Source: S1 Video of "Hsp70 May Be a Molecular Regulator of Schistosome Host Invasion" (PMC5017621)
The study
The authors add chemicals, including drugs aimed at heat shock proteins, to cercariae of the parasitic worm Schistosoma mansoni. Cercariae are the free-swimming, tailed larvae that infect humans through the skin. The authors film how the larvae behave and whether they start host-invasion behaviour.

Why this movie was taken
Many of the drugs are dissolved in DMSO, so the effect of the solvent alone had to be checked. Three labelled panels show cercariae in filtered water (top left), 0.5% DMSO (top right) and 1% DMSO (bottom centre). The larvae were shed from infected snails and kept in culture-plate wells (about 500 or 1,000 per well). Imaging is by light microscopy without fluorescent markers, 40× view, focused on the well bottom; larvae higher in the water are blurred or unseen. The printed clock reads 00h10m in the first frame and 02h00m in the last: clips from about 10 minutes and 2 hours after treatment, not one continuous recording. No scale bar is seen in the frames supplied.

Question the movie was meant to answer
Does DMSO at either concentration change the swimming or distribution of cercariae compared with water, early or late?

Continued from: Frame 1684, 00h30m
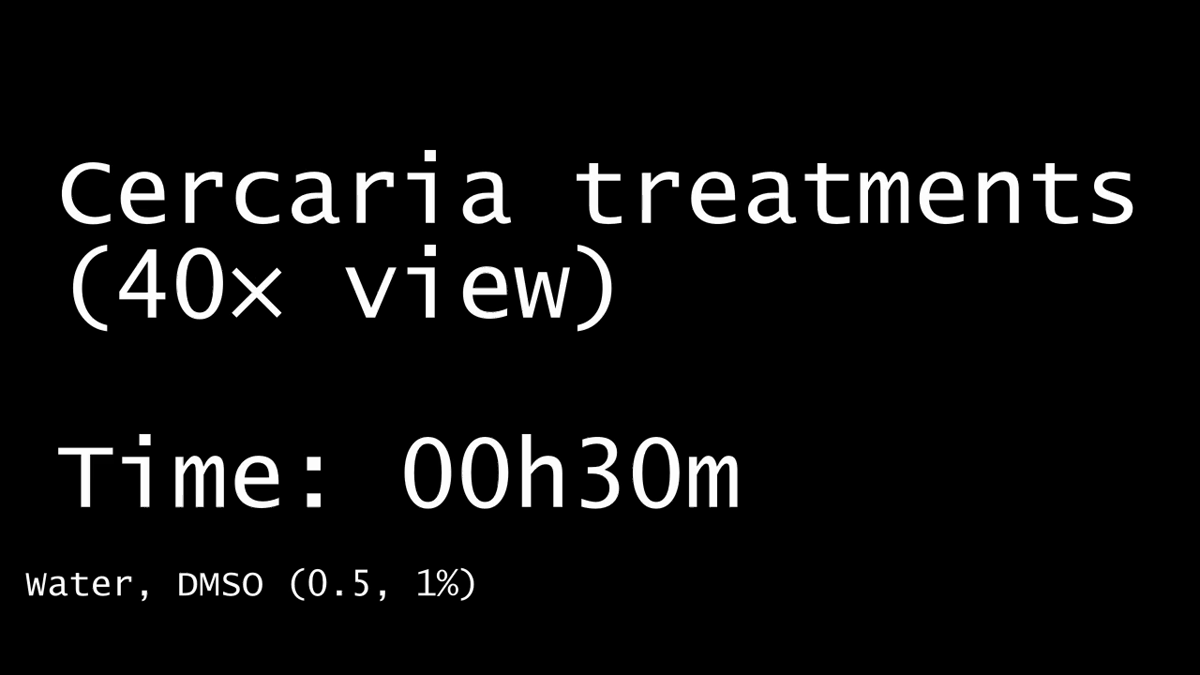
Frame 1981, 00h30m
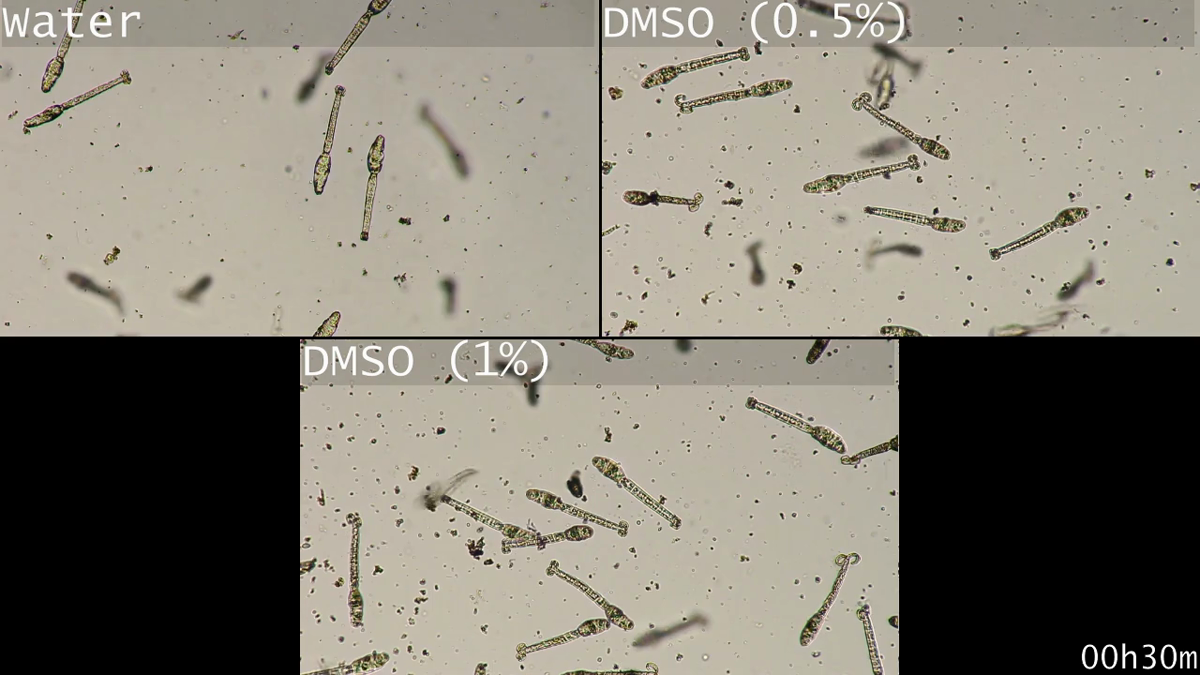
Cercariae at 30 minutes show no loss of suspended larvae at 0.5% DMSO, so the settling that would accompany failing tail muscle is not apparent there. About half a dozen or more blurred larvae hang or swim above the bottom in 0.5%, against about five in water and three or four in 1%. The scarcity in 0.5% at 20 minutes therefore probably reflected swimmers passing in and out of a small field.

The tail motor probably still works at both doses, because a larva at the lower field edge in 0.5% and another beside the central cluster in 1% are smeared as if caught mid-stroke. Larvae in 1% are again the most crowded on the bottom, but this was already so at 10 minutes, so uneven loading remains as plausible as sinking.

Head and tail remain joined in every larva fully in view on the bottom. A shorter one in 0.5%, with a clump of debris lying at its neck, is probably contracted. Whether resting larvae can launch needs later frames.

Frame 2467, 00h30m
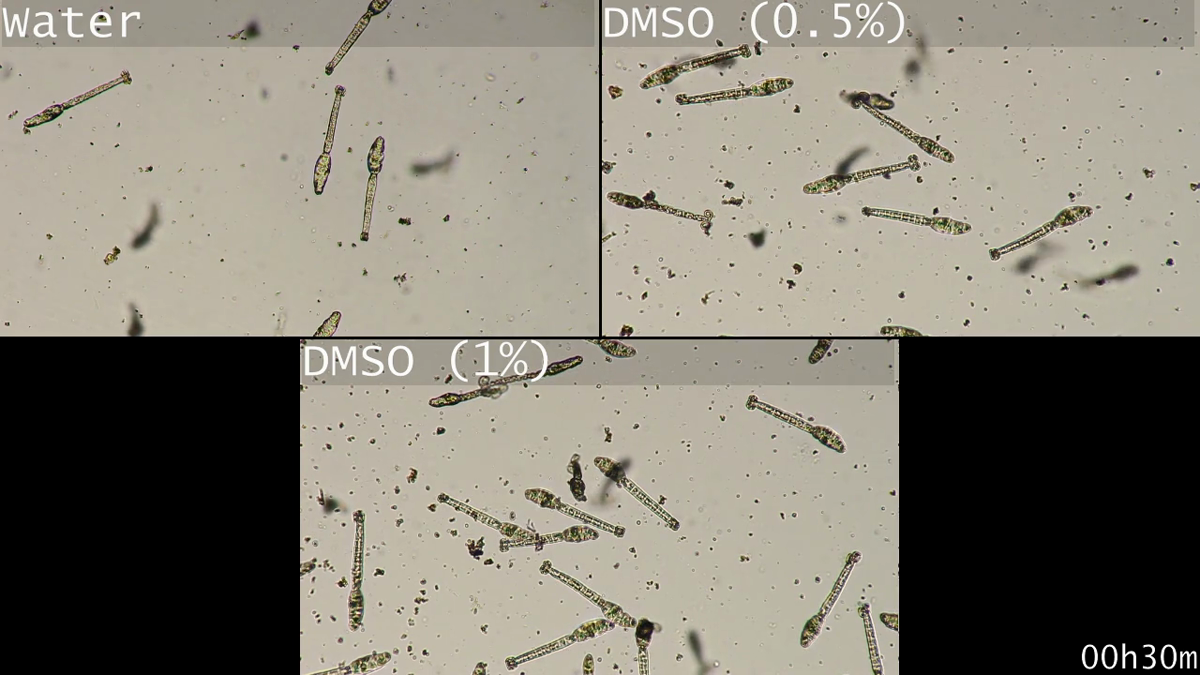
Cercariae resting on the bottom can still launch at 30 minutes in both water and 1% DMSO, which answers the question left open. One sharply focused larva near the upper left edge in water and one near the upper right edge in 1% leave early, the second with its tail thrown into deep curves, so the larger dose has not abolished burst initiation from rest.

Settling is visible at both DMSO doses. In 1%, two larvae lying tail to tail sharpen gradually into focus, apparently sinking together, perhaps with tails or forks entangled. In 0.5%, a suspended larva comes slowly into focus over the tail tip of a bottom larva while foreshortening into a compact shape. Other larvae in both fields still swim in smeared bursts, so this looks like ordinary sinking between bursts rather than solvent weakness.

In 0.5%, the short larva lengthens by roughly two-fifths and its head slides past the debris clump, probably as circular muscle squeezes the relaxing body longer. It had therefore been contracted, not injured. A compact larva by the central cluster in 1% also lengthens, by stretching or tilting.

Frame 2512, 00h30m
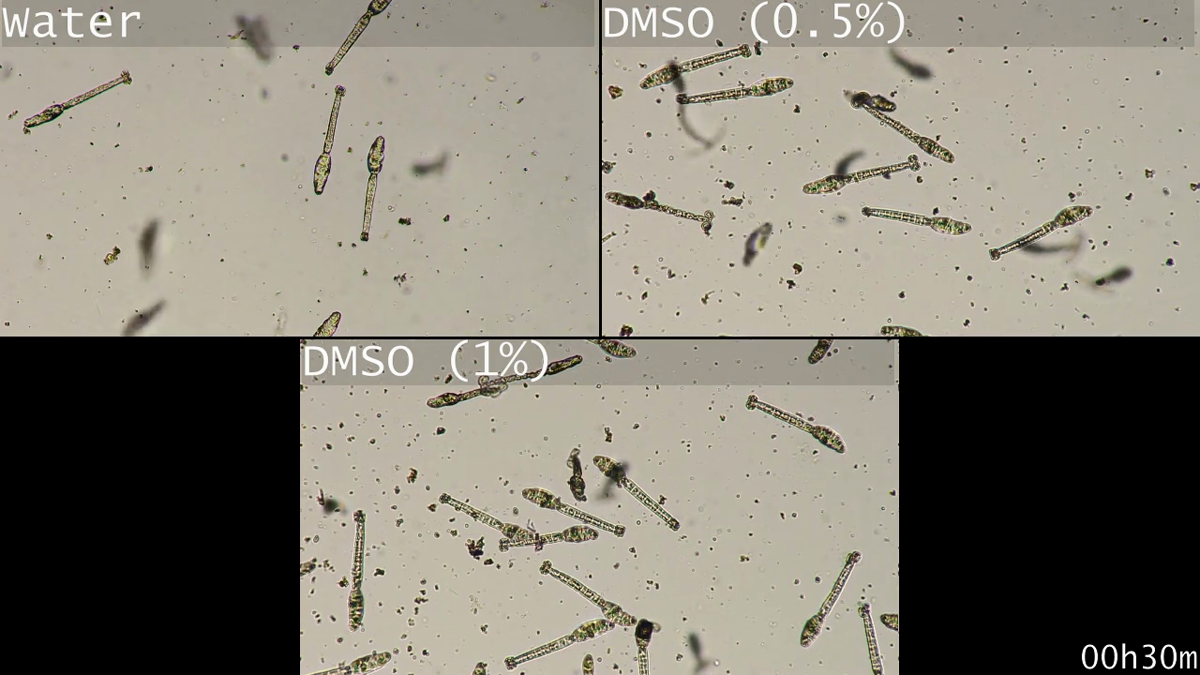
Cercariae in water and 0.5% DMSO are actively swimming, while those in 1% are all in the resting phase. In water, two suspended larvae near the lower left turn repeatedly with smeared bodies, a third at the upper edge starts later, and a fourth hangs still.

In 0.5%, two swimmers sweep their tails into deep curves, so the tail muscle still bends strongly. A compact larva there stays motionless until the very end, then abruptly opens into a longer, tilted shape, as expected when a burst begins. Its neighbour to the right gradually foreshortens, probably tilting upright at rest.

In 1%, three blurred larvae hold position with no stroke visible. This is the first contrast that could suggest DMSO lowers burst frequency, but larvae there swam just beforehand, and three animals resting briefly may be chance. They also remain above the bottom, so their quiet has not yet led to visible settling. Bottom larvae barely move in any condition.

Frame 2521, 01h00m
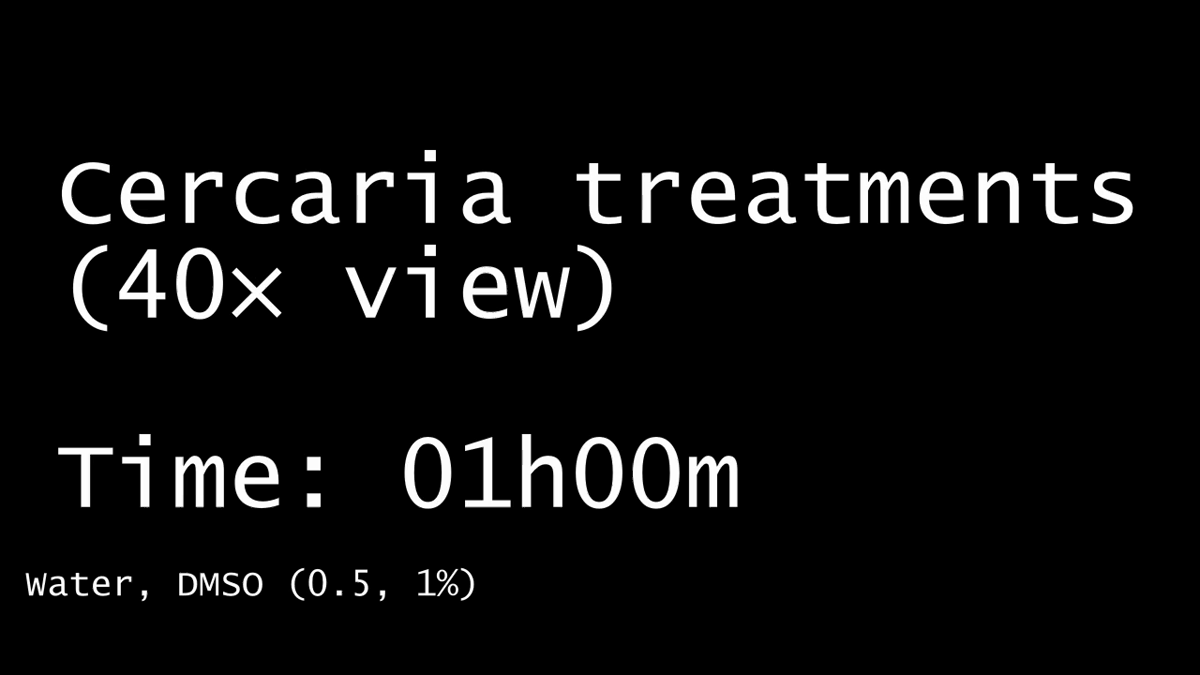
No cercariae are visible at the one-hour mark, because the title card replaces the panels, so whether they kept swimming through the intervening half hour is unknown.

The 30-minute clip ends with about four suspended larvae in water, six in 0.5% DMSO and three in 1%. In 0.5%, one larva is still sweeping its tail and another holds a deep curve left by a burst, so the lower dose shows no sign of failing tail muscle. Head and tail remain joined in the bottom larvae that lie fully in view.

The 1% field is less clear. Uneven loading alone should raise both bottom and suspended numbers, yet only the bottom is crowded there. A modest shift toward settling is therefore possible, but local clustering in a small field could produce the same pattern. Because that crowding was present at 10 minutes, a solvent effect would have to be rapid. Further accumulation at one hour in 1%, but not in water, would instead suggest slow exhaustion or muscle weakening.

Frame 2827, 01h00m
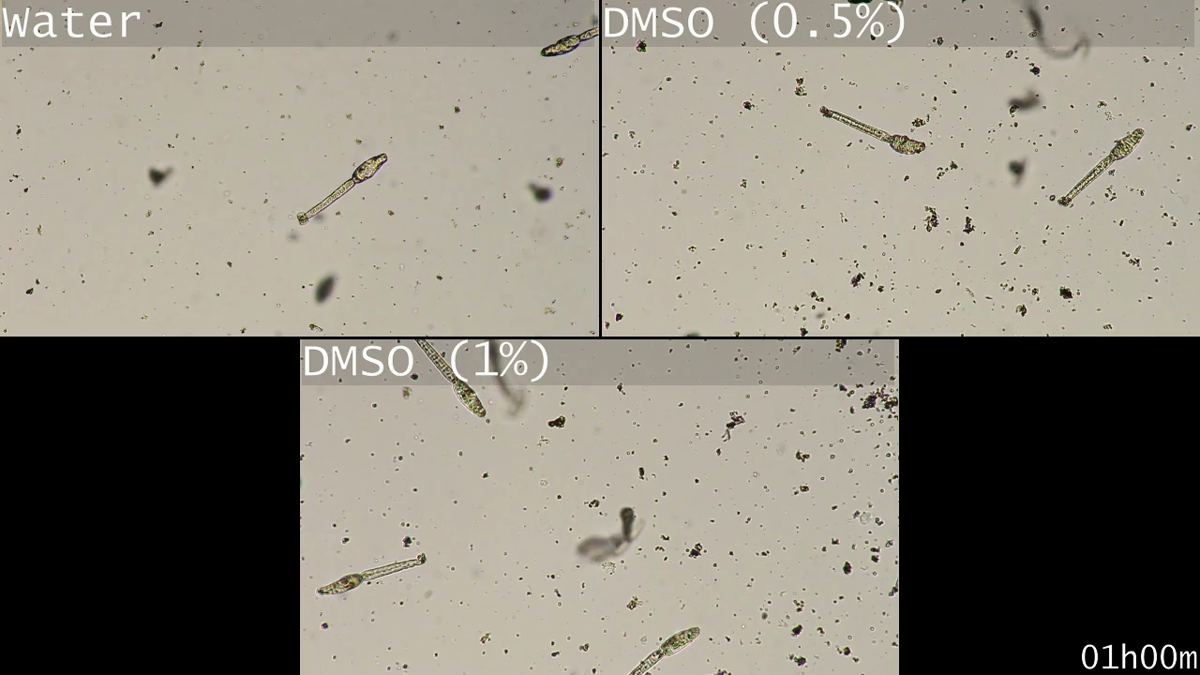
Cercariae at one hour do not show the extra settling in 1% DMSO that slow exhaustion or muscle weakening would predict. Three larvae lie on the bottom there, two of them cut by the field edge, against two in water and two in 0.5%. The earlier crowding in 1% is absent from this view, so it was probably local clustering, although the field may cover a different patch of the well.

About three larvae are suspended in each condition. Those in water are all compact and dark, as expected if they are hanging upright at rest. In 0.5% one holds a curved tail. In 1% a compact, dark-headed larva overlaps a blurred, bent neighbour that may be mid-stroke, and a third with a curved tail lies near the upper edge, so the tail can still bend at both doses. Whether they are beating needs later frames.

Head and tail remain joined in the bottom larvae fully in view, so an hour in solvent has not caused visible tail loss in them.

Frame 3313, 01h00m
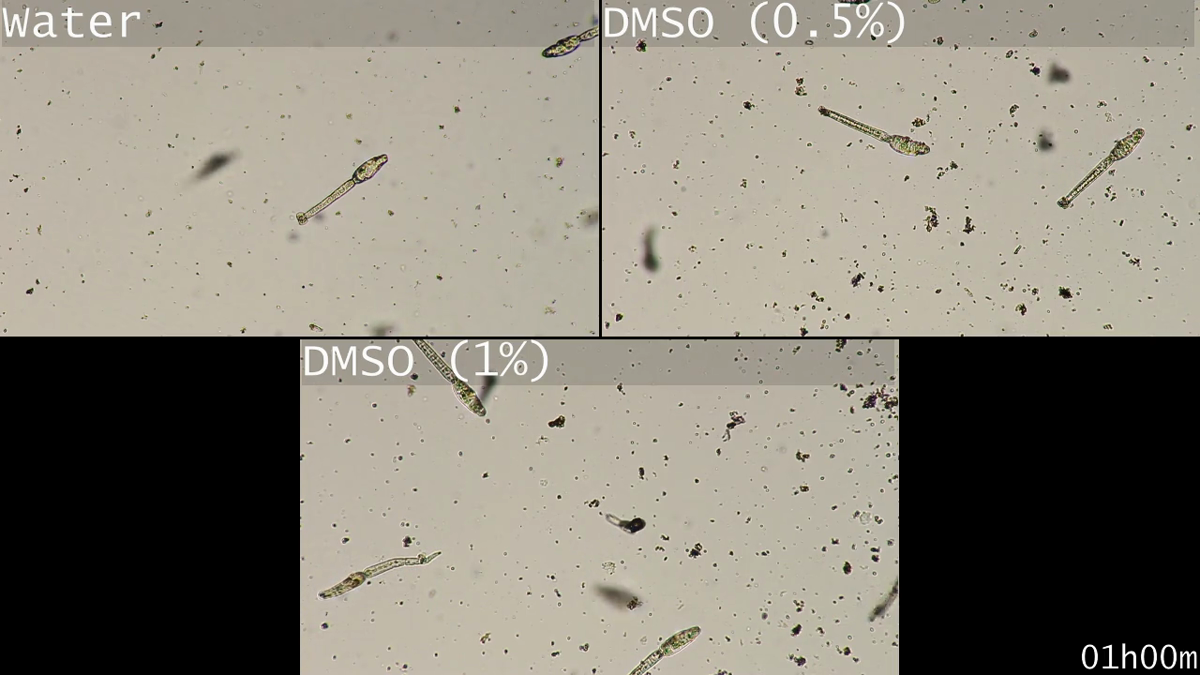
Cercariae in all three conditions still fire and stop tail bursts after an hour, so exposure to DMSO has not exhausted the tail motor. In water, one compact larva smears, rests again, then stretches out late, while two others shift toward the field edges. In 0.5% DMSO, a new arrival hangs still, sweeps its tail into a deep curve, then straightens.

In 1% DMSO, a dark-headed larva with its tail in view turns side-on, then returns to a compact pose with the tail pointing elsewhere, a brief burst that scarcely carries it. Its blurred neighbour repeatedly changes posture. A larva on the bottom gradually unfolds its tail tip into a thin projection and bends its tail, probably by slow muscle activity. This supports the idea that compact tips are folded forks, and shows that this larva is not paralysed.

Another larva slides into the 1% field tail-tip first, sharply focused on the bottom, and lies there with its fork folded until, right at the end, its tail suddenly smears. Larvae resting on the bottom at the higher dose can therefore still begin a burst at one hour.

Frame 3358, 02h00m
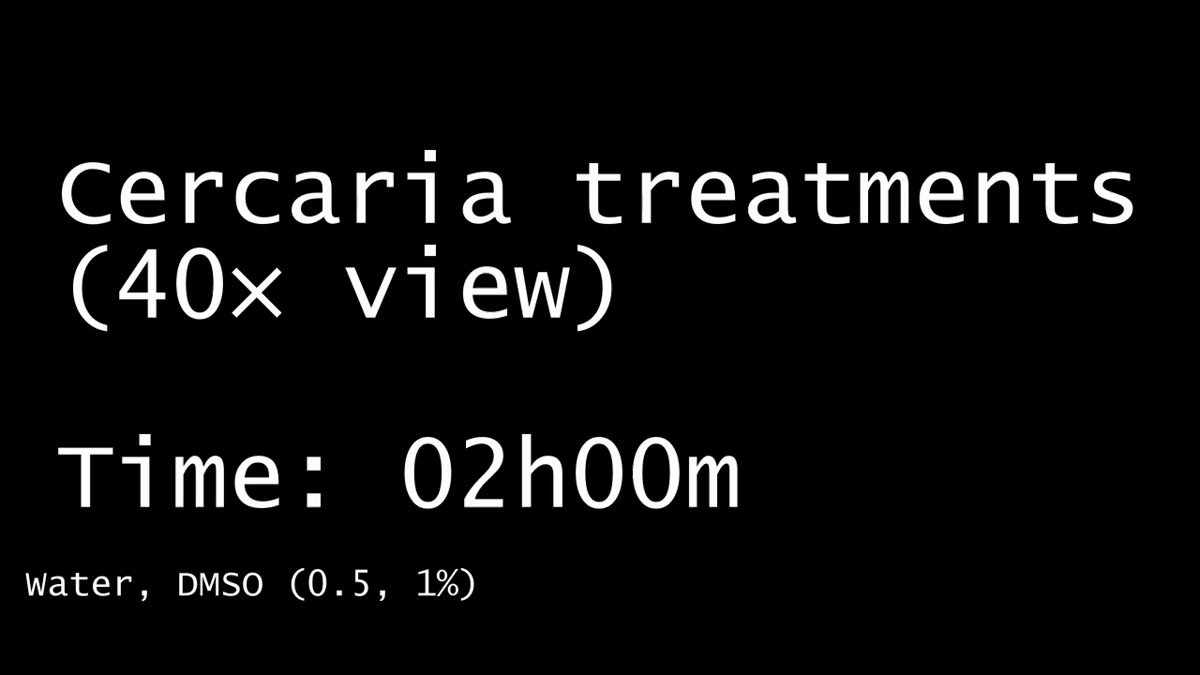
Cercariae in all three conditions end the one-hour clip still swimming, and the most vigorous strokes come from the higher dose. In 1% DMSO, the larva that had been lying on the bottom at the right edge throws its tail into deep, smeared curves, works down along the edge and leaves the field, while a second swimmer lower in the field turns through several postures before slowing. After an hour at 1%, a larva can therefore go from rest on the bottom to strong, repeated tail contraction, which argues against solvent-induced exhaustion.

In water, one suspended larva swings round, lengthens from its foreshortened pose and then slows. In 0.5%, a compact larva hangs still until near the end, then suddenly smears longer, so its long rest was not paralysis.

The other larvae on the bottom keep their places in every condition, and those fully in view retain their tails. The two-hour title card then hides the larvae and skips about an hour, so whether slower exhaustion or settling develops awaits the last clip.

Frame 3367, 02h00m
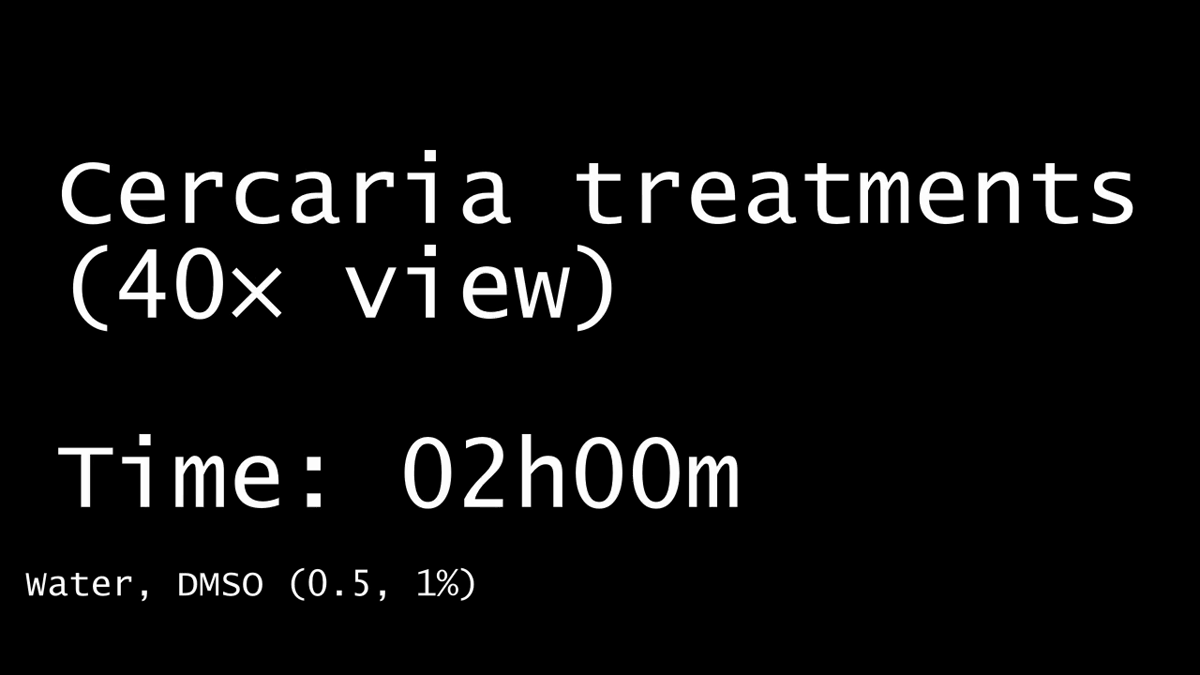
No cercariae are visible in this interval, because the two-hour title card stays on screen, so their swimming and settling cannot be judged and the evidence still stops at the one-hour clip.

Two hours is a useful test mainly for slow, cumulative harm. Cercariae cannot feed, and in other work they live about a day or so and lose infectivity sooner as glycogen runs down. Larvae in plain water should therefore still have fuel for bursts at this point. If those in 1% DMSO, or in both doses, lie on the bottom without launching while water larvae still swim, the solvent would be the likelier cause. Similar bursts and suspended numbers in all three conditions would instead suggest that DMSO leaves the tail motor and its nervous control largely intact, although such small fields could miss a modest change in burst frequency.

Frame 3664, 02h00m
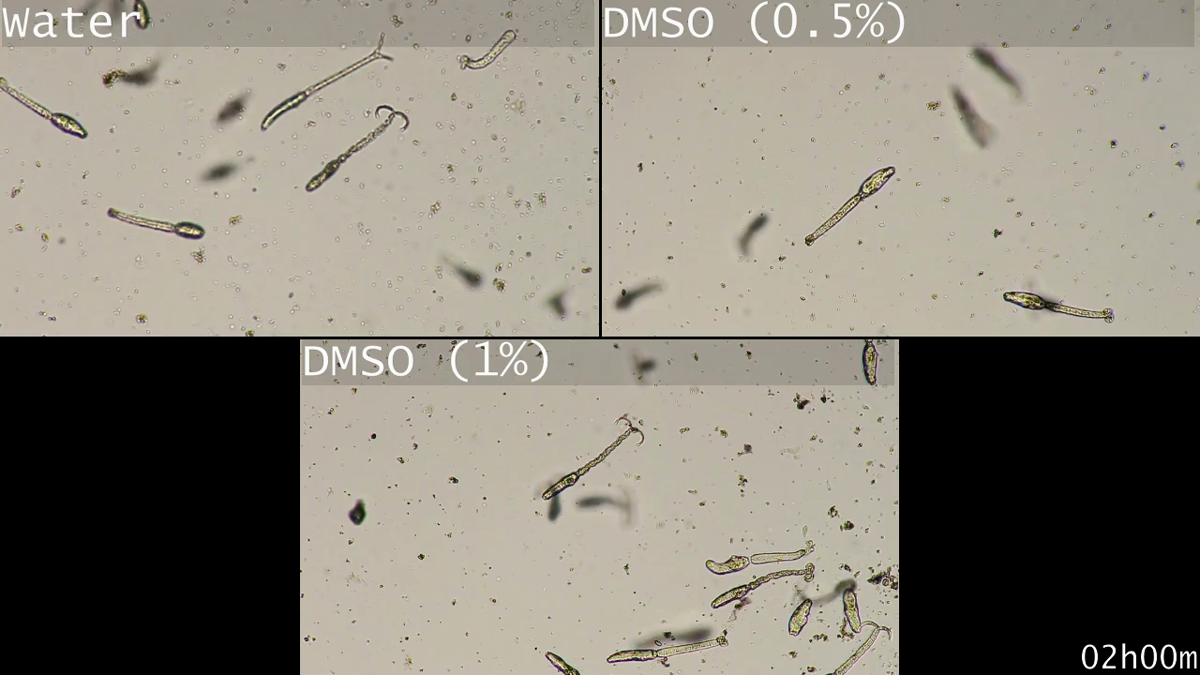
Cercariae at two hours remain suspended in all three conditions, with about five in water, four or five in 0.5% DMSO and five or six in 1%. The tail motor has therefore probably not failed in solvent, although this single view cannot show beating. Bottom larvae are most numerous in 1%, clustered at the lower right, but 0.5% has only two against about five in water, so settling does not rise steadily with dose.

Some larvae have now parted from their tails. In 1%, one head lies a short gap away from a blunt-ended tail that still carries its fork, and two short bodies nearby have rounded rear ends and no tail. Water holds the matching product, a headless tail with one blunt end and a folded fork at the other. Because shedding has also happened without solvent, ageing or handling could explain it, although these few animals cannot show whether 1% DMSO raises the rate.

Some larvae in both water and 1% have beaded tails and opened or curled forks. Uneven contraction of the tail wall could produce the beading, and it is again not specific to DMSO.

